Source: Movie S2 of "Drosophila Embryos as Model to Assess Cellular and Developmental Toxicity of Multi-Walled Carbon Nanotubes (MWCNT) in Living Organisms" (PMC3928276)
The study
The authors inject multi-walled carbon nanotubes into living Drosophila embryos at the syncytial blastoderm stage, when the nuclei still share one cytoplasm, and follow the embryos as they develop to test whether the nanotubes are toxic.

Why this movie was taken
It follows an injected embryo through the period of gastrulation, a major cell movement. The embryo carries the protein trap Jupiter-GFP, which labels microtubules (green) and is used to outline the cells. The nanotubes were labelled with the red lipophilic dye DiI and injected at 1 mg/ml in 10% DMSO/water; white arrows point to red nanotube deposits. Single view, live confocal imaging. The caption states 70 min at one frame every 30 s, but the file has only 53 frames, so the real interval between frames is uncertain; no clock is printed. Scale bar 10 µm. The paper's figures are ventral views with anterior up; this is not stated separately for the movie.

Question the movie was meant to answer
How do cells at and away from the nanotube deposits behave during this stage, and does their behaviour differ?

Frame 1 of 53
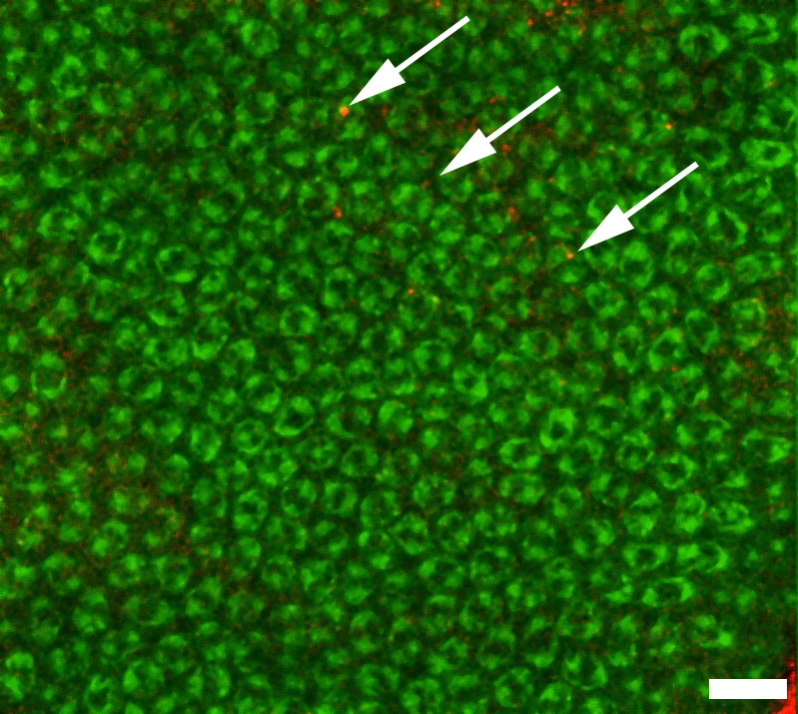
The embryo's surface is a single sheet of cells, or cells still being completed, built when membrane grows down between the nuclei of the syncytial blastoderm. In each one, Jupiter-GFP marks microtubules, which in normal embryos spread from apical centrosomes and wrap the nucleus like an inverted basket (PMC12697561). Gastrulation then reshapes the sheet: in other Drosophila embryos, apical actomyosin constricts ventral cells so they fold inward as mesoderm, while lateral cells intercalate to lengthen the germband. Nanotubes injected before cellularization can be trapped inside cells or between them, so the experiment asks whether cells holding deposits still change shape, move and divide like their neighbours.

At present the sheet looks to be in interphase and not yet folding. Jupiter-GFP forms rings about 5 µm across around dark centres, probably nuclei, spaced roughly 5.5–6.5 µm apart, a density that fits cycle 14; I see no clear spindles and no furrow. Many rings carry two brighter caps, probably the asters of a centrosome pair, so an array looks like filled patches wherever the plane cuts it nearer its apex. DiI-labelled deposits are small puncta scattered among the cells, with a fainter haze that could be fine nanotubes, free dye or yolk autofluorescence. Cells beside the puncta carry microtubule arrays much like those farther away, so no local damage is evident yet.

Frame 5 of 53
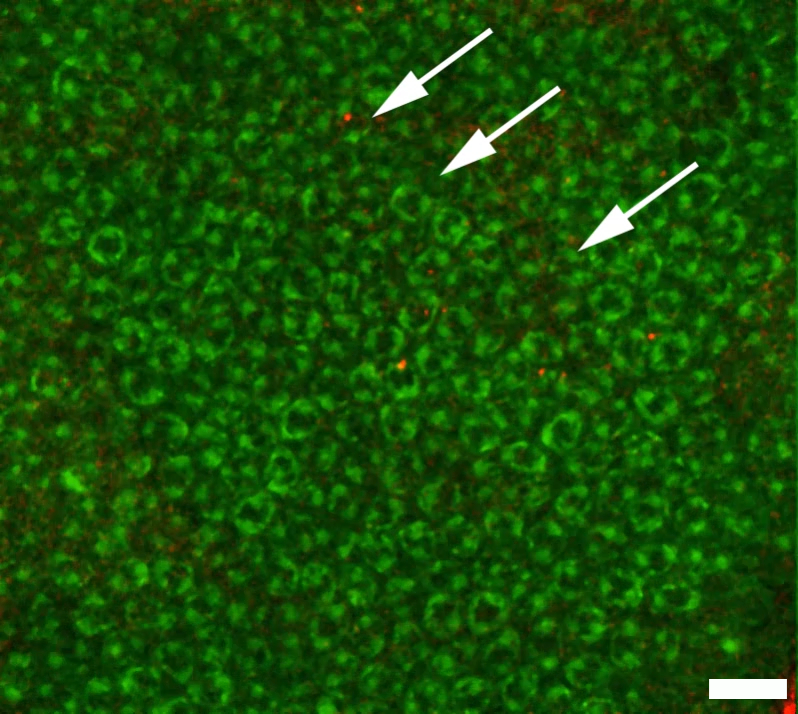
The sheet holds its position while the microtubule arrays caught in this plane change. Recognisable ring-bearing cells stay with much the same neighbours, and tissue moves less than 1 µm anywhere, so it has not begun to flow, intercalate or furrow here. Many Jupiter-GFP rings give way to small patches, often in pairs, leaving scattered larger rings. The likeliest reason is that cells or their nuclei are shifting in height relative to the optical plane, so more baskets are cut above the nucleus, at their centrosomal asters. The steady dimming of the whole field is probably bleaching rather than microtubule loss, because it comes in alternating steps of about 3% and 5.5%, as if one scan separates some frames and two separate others. I see no clear spindles, so division does not explain the change.

The DiI-labelled deposits are less constant than the cells. The one near the first arrow barely moves, while others appear or vanish between frames, and a bright one near the middle of the sheet then persists. Small aggregates probably drift or are carried through the plane in the cytoplasm. The dimming is not confined to cells beside deposits, which argues against a local nanotube effect.

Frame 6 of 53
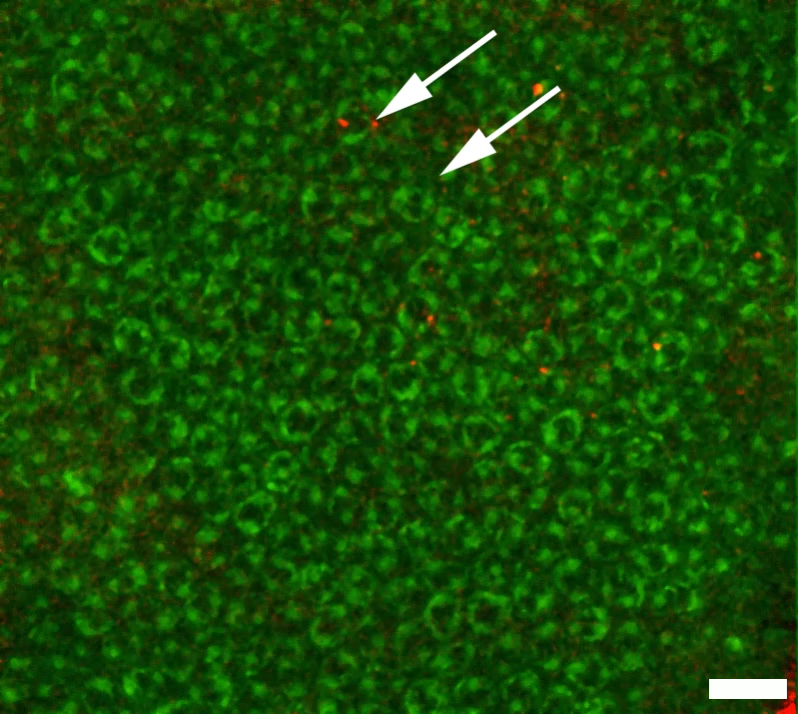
The sheet stays in place while the nanotube deposits beneath or within it keep shifting. Most recognisable ring-bearing cells keep their positions and neighbours, with no furrow, directed flow or clear spindles. Several microtubule rings become more complete toward the right side, probably because their nuclei now sit nearer the optical plane. This patchy recovery favours changes in height over steady microtubule loss.

DiI-labelled deposits behave differently from one another. One beside a ring on the right moves about 1 µm and now lies against its rim, and another farther down hardly moves. A large one appears near the anterior edge (if anterior is up), too abruptly to have formed there, so it probably entered the plane from another depth. The bright central deposit I called persistent has now gone or faded, yet the ring it touched remains intact. Cells near deposits therefore still show no visible microtubule defect, though contact in one plane cannot show whether a deposit is inside a cell.

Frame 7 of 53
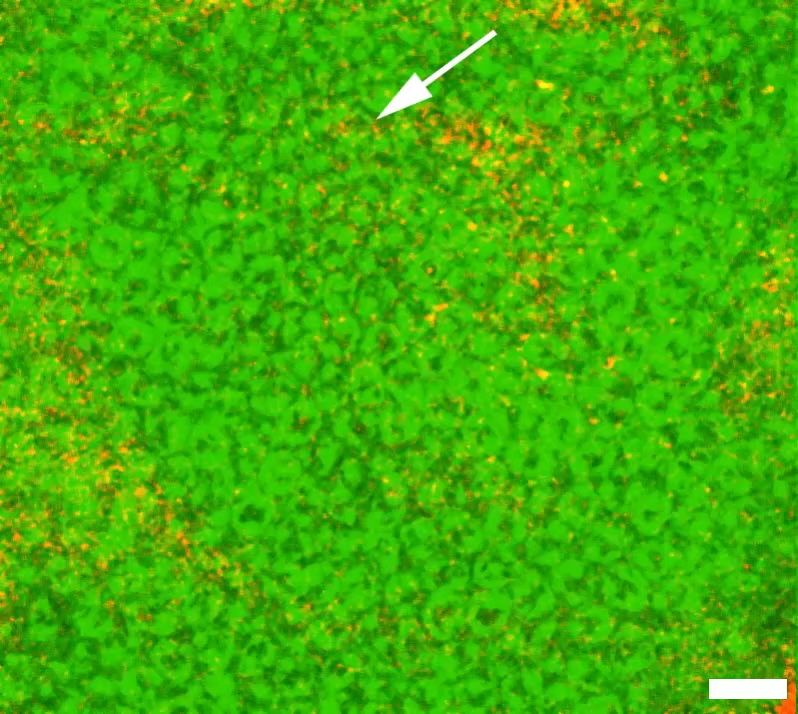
The sheet is probably still in interphase and holding its place; nothing here shows the cells suddenly making more microtubules. Jupiter-GFP and DiI both jump across the whole field in one frame and the GFP saturates, which points to a change in gain or display scaling, so intensity cannot be compared with earlier frames. Several recognisable rings, including a large one on the left and others lower in the sheet, keep their positions around dark centres, with no furrow or directed flow. Spindles would be hard to recognise at this saturation.

The brighter DiI shows that the haze is regional, concentrated in patches where it was already faintly present, so dispersed nanotubes or free dye probably did not spread in this interval. Several discrete deposits stay within about 1 µm of their earlier sites, but the one against a ring's rim on the right is no longer distinct, probably having left the plane. Cells within the haze hold their place like those outside it, though saturation would hide subtle microtubule damage.

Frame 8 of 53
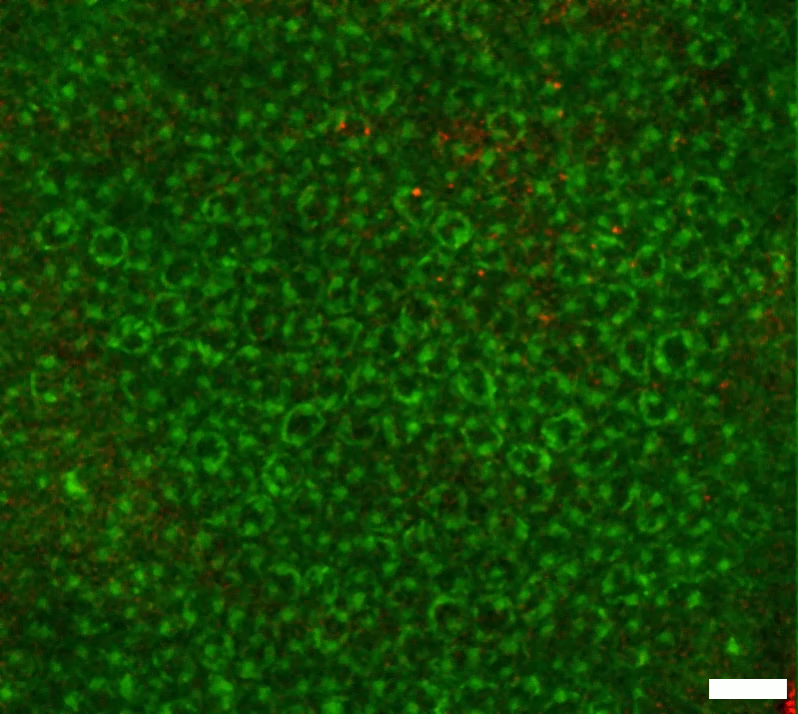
The cells still look to be in interphase, holding their sheet together with microtubule arrays that survived frame 7. Both labels return to their former brightness in one step, so that jump was indeed gain or display, not a burst of microtubule assembly. Several Jupiter-GFP rings, about 5 µm across, keep their places on the left and lower in the sheet, and no furrow, flow or clear spindle appears. Scattered rings among many small patches again suggest nuclei at different heights, as expected if the plane cuts some baskets around the nucleus and others above or below it.

The nanotube deposits turn over faster than the cells. The central pair is gone and new puncta lie a few micrometres away, which I cannot match to the old ones, while the haze keeps its place. Small aggregates probably drift through the plane, whereas whatever makes the haze is more confined. A complete ring borders the densest anterior haze (if anterior is up), so exposure there has not visibly disrupted that cell's microtubules.

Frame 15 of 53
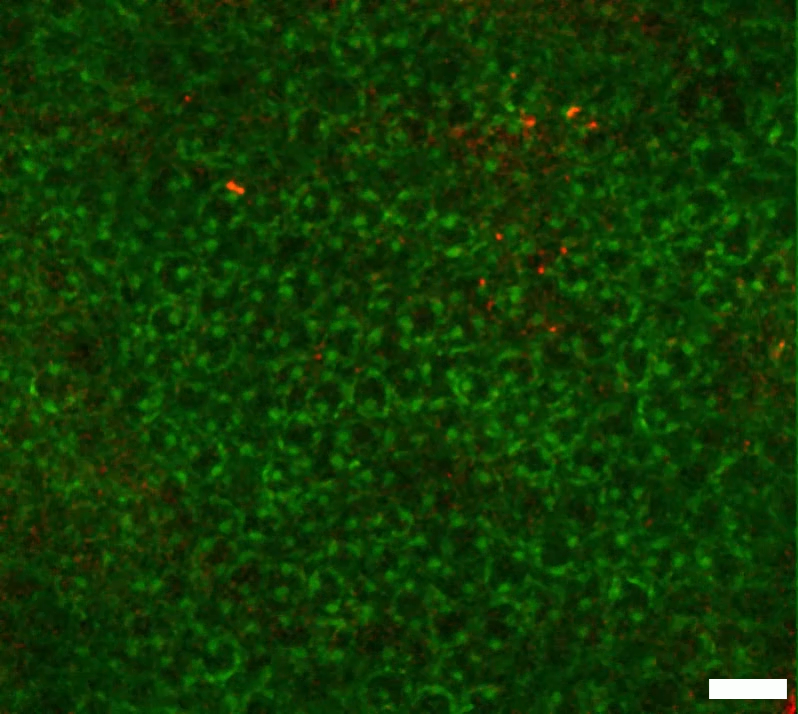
The sheet stays in place while its microtubule arrays become harder to resolve; gastrulation movements have not begun here, since the two flanks approach each other by less than 0.5 µm. One large ring on the right holds its place for most of the interval, then its Jupiter-GFP rim breaks up, while another comes into view near the lower edge. Most arrays now show as small bright spots, often paired, which are probably centrosomal asters. Rings lost at fixed sites suggest nuclei or baskets shifting in height relative to the plane, or the plane drifting. The field-wide dimming continues in the small regular steps expected of bleaching. I see no clear spindles, furrow or directed flow.

The larger DiI-labelled deposits now qualify my claim that deposits turn over faster than cells. An elongated aggregate on the anterior left (if anterior is up), close to where a single deposit lay in frames 3–4, stays within about 1–2 µm from frame 10 while its orientation changes, as if tethered or confined but free to turn, perhaps inside one cell. Others gather around the anterior haze, probably entering the plane. Ring loss also occurs far from deposits, so it shows no local nanotube effect.

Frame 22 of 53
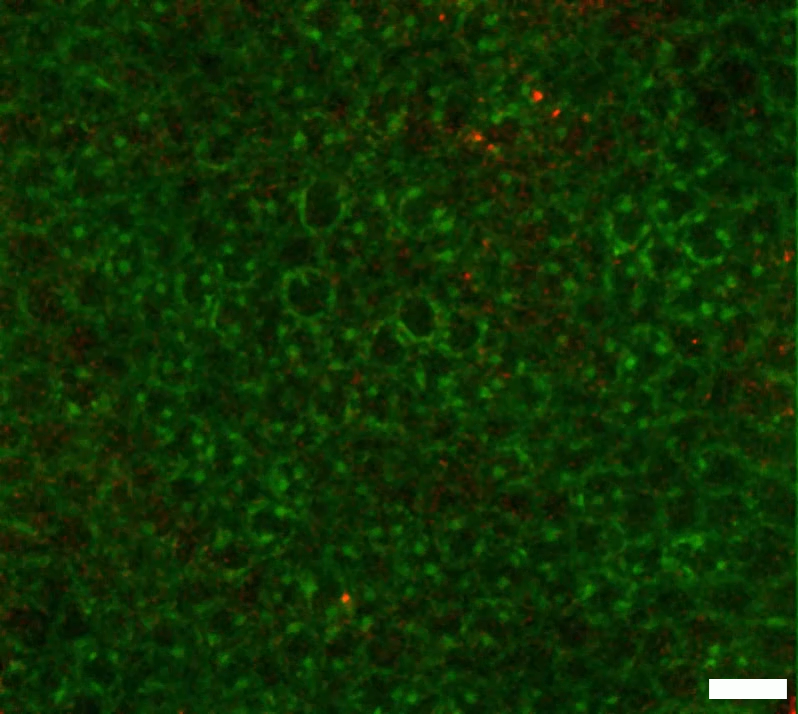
Cells on both flanks begin moving toward the midline, the first gastrulation movement here. Left-flank cells shift inward by about 2–4 µm and right-flank cells by about 3 µm, while cells along the centre shift less than 1 µm, and the motion quickens through the interval. Movement from both sides toward a still line argues against drift. Apical actomyosin in ventral cells probably provides the pull: in other embryos the central mesoderm constricts first and its neighbours stretch toward it before the ectoderm follows (PMC4846315). No furrow is visible.

Three Jupiter-GFP rings just anterior of the middle (if anterior is up) lie near the still line, hold their sites almost throughout and sharpen into smooth outlines about 6 µm across. They probably mark nuclei coming fully into the plane. Rounding before mitosis is another possibility, but no spindle forms here.

The elongated nanotube aggregate breaks into a few puncta around frame 19, and only a dim one remains close by in frame 21, so a loose cluster has probably separated or partly left the plane. Deposits persist around the anterior haze. Tissue at the level of the haze closes in by about 5.5 µm across a 60 µm width, against 4–6 µm elsewhere, so the haze does not visibly hold it back.

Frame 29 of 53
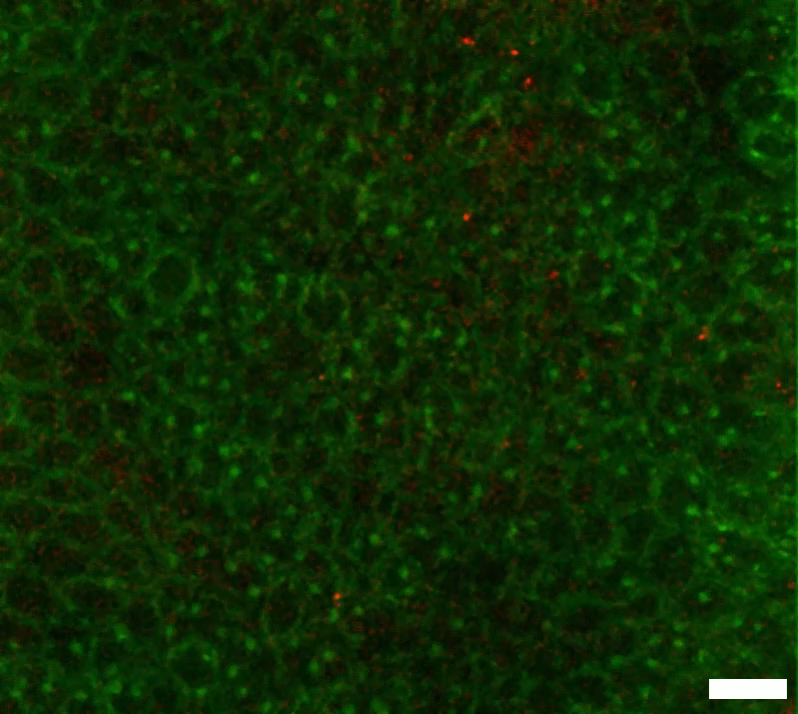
Both flanks now converge clearly, so the presumptive mesoderm between them is probably narrowing before any furrow shows. Right-flank cells move inward about 8–11 µm and left-flank cells about 3–6 µm, while cells near the centre move only 1–2 µm. A 60 µm-wide stretch of tissue loses about 13–14 µm, close to a fifth of its width. The larger movement on the right could include some roll of the embryo or a midline lying left of centre.

Two Jupiter-GFP-bright, ring-bearing cells enter at the right anterior margin (if anterior is up) around frame 27, and their inner edge advances 3–4 µm by frame 29, much like the tissue beside them. They therefore ride the inward flow, though curvature probably makes that margin brighter. Their size could reflect rounding before mitosis, but no spindle shows. The three smooth rings hold their sites to about frame 25, then mostly fade without dividing, so changing height fits better than mitotic rounding.

A nanotube punctum left by the broken aggregate drifts inward about 2 µm with the left-flank cells, whereas two deposits nearer the midline flicker but stay within 1–2 µm. Deposits thus move like the tissue around them. The narrowing is the same at the level of the haze as elsewhere, giving no sign of local toxicity.

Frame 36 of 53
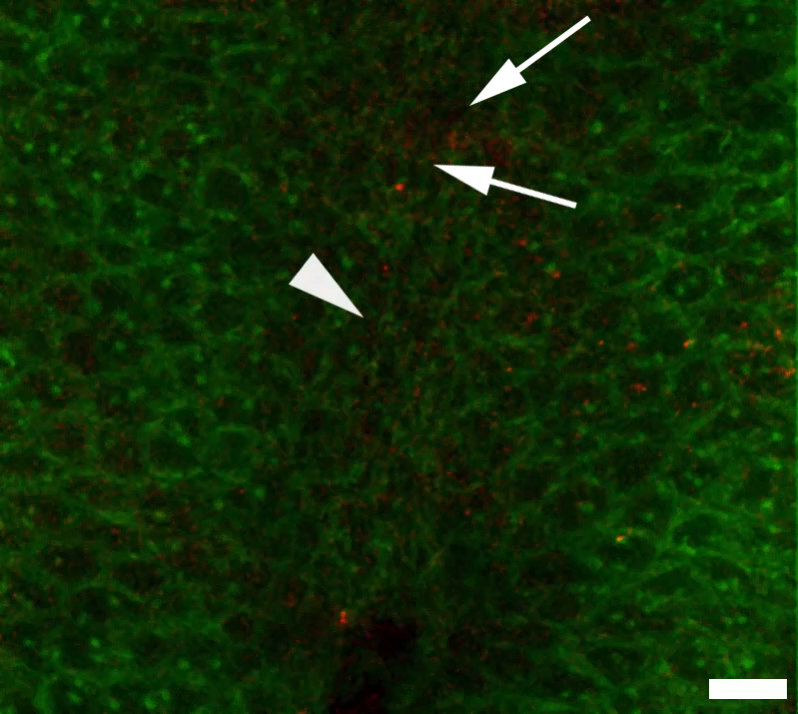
The presumptive mesoderm is narrowing fast and starting to sink as the ventral furrow opens. Along a central strip, Jupiter-GFP spots give way to a dim, fine meshwork of outlines about 2–3 µm across, while larger dark-centred cells occupy both flanks; small outlines there fit constricted cell apices. A central band about 18 µm wide loses roughly 7 µm at the level of the anterior haze (if anterior is up) and up to 14 µm near the lower edge. There a dark gap about 8 µm wide, barely hinted at in frame 35, is open by frame 36, probably where the furrow dips below the optical plane. Apical actomyosin constriction is the likely driver, and some flank cells look stretched toward the midline.

Both flanks follow, by about 6 µm on the left and 11–12 µm on the right. The anterior DiI haze shifts about 5–6 µm toward the strip, as the cells around it do, and new deposits enter on the right flank.

The gap opens well away from the arrowed deposits, but nanotubes need not explain that. Tissue anterior to the haze converges no more than tissue beside it, and in other embryos the furrow deepens first at mid-embryo and spreads toward the poles (PMC9187723). A spreading fold is therefore the simpler reading.

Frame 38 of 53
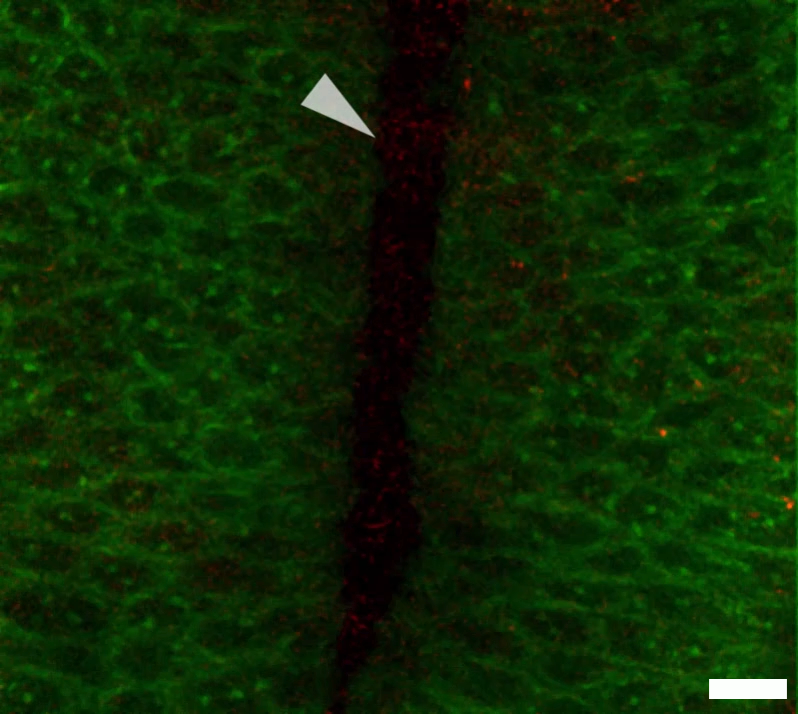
The ventral furrow now runs through the whole visible length of the sheet, as the presumptive mesoderm sinks below this plane. The gap extends from the lower end into a continuous groove by frame 37, so adjoining cells dropped in quick succession. In other embryos, apical actomyosin linked through adherens junctions coordinates this folding. Flank cells, especially lower ones, stretch toward the groove, consistent with pulling from the midline. The two ends are at different stages: by frame 38 the groove has widened to about 13 µm at the anterior end (if anterior is up), while at the lower end it has shrunk from about 8 µm to 2 µm as the lips approach each other.

Beside the anterior DiI haze, tissue almost bridges the groove in frame 37, leaving about 3–5 µm, but the gap is 8–10 µm wide by frame 38. A second narrow place, about 4–5 µm wide, lies some 12 µm anterior to the haze and opens at the same time. The constriction is therefore not peculiar to deposits and probably shows an uneven fold still dropping through the plane. Haze remains in the adjacent lip. DiI signal inside the groove is about twice as strong at the haze's level as along most of its length, so some labelled material has probably gone in with the mesoderm, although out-of-focus light could contribute.

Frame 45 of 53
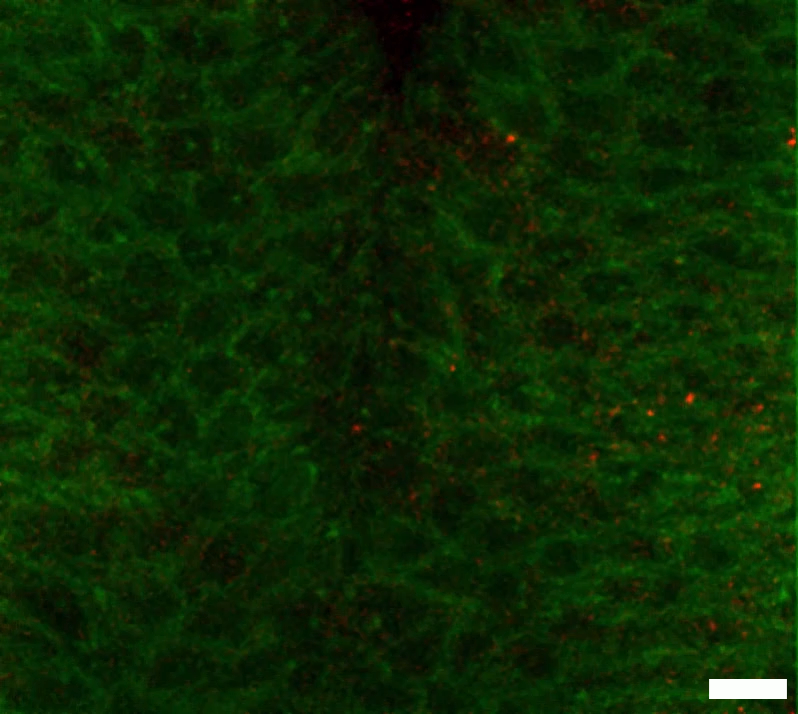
The ventral furrow is closing as ectoderm from both flanks meets over the mesoderm, which is probably now an internal fold. The groove, about 8 µm wide, narrows first in its middle and lower half to a thin slit by frame 41 and shuts there by frame 42. By frame 45 its lips touch along nearly the whole midline, leaving a dim seam and an open wedge at the anterior end (if anterior is up). Both flanks still converge, by about 14 µm on the left and 16–22 µm on the right. A deposit at the haze's edge moves 3–4 µm inward over frames 43–45, and another on the right, probably the same one throughout, about 6 µm. Cells low on the left also slide some 10–15 µm posteriorly, perhaps an early sign of germband extension. Cells on the left look less stretched, perhaps because tension falls once the lips meet.

The haze-bearing lip closes by about frame 43, after the middle but before the tissue anterior to it, and its flanks converge as far as those at other levels. That fits closure spreading anteriorly, not a delay caused by nanotubes.

The bright centrosomal spots of Jupiter-GFP become about a third fewer on both flanks, leaving a meshwork around the cells. In other Jupiter-GFP embryos, microtubules shift from centrosomal to non-centrosomal arrays as germband extension proceeds (PMC12697561), although a deeper optical section could look similar.

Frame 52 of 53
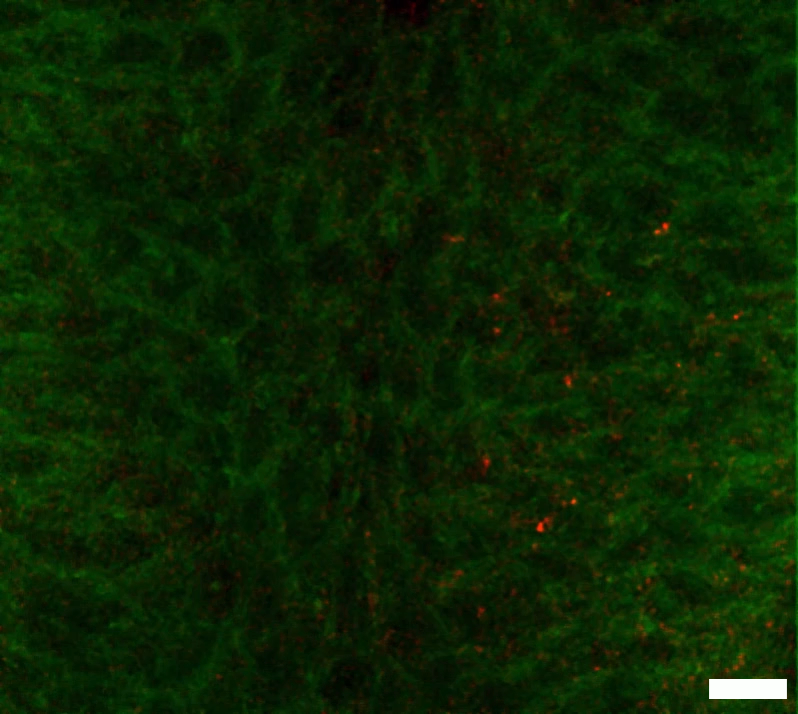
The embryo is now passing from furrow closure to what is probably germband extension. The anterior wedge (if anterior is up) mostly closes by frame 46, yet tissue on both flanks keeps narrowing toward the midline and now slides posteriorly. Right-flank cells move inward about 14–18 µm and left-flank cells about 8–12 µm. The seam shifts only 1–3 µm sideways, but its cells slide posteriorly as well. Posterior movement grows along the body, from about 4–10 µm near the anterior edge to 15–20 µm farther back. Whole-embryo drift could add a uniform part but not this gradient, so the tissue is lengthening by about a fifth while it narrows by about a third. In other embryos, polarized myosin drives cell intercalation, and posterior midgut invagination stretches the germband as well (PMC11081494); neighbour exchanges are not resolved here.

Several DiI-labelled deposits travel with their cells. The one I followed toward the midline goes about 19 µm inward and 16 µm posteriorly, a probable match nearer the midline about 14 and 20 µm, and one farther anterior about 17 and 11 µm.

Allowing for distance from the seam, the deposit-rich right flank and the left flank, which has few deposits, narrow to nearly the same degree. Nanotube-bearing tissue therefore keeps pace in this embryo. I see no clear spindles.

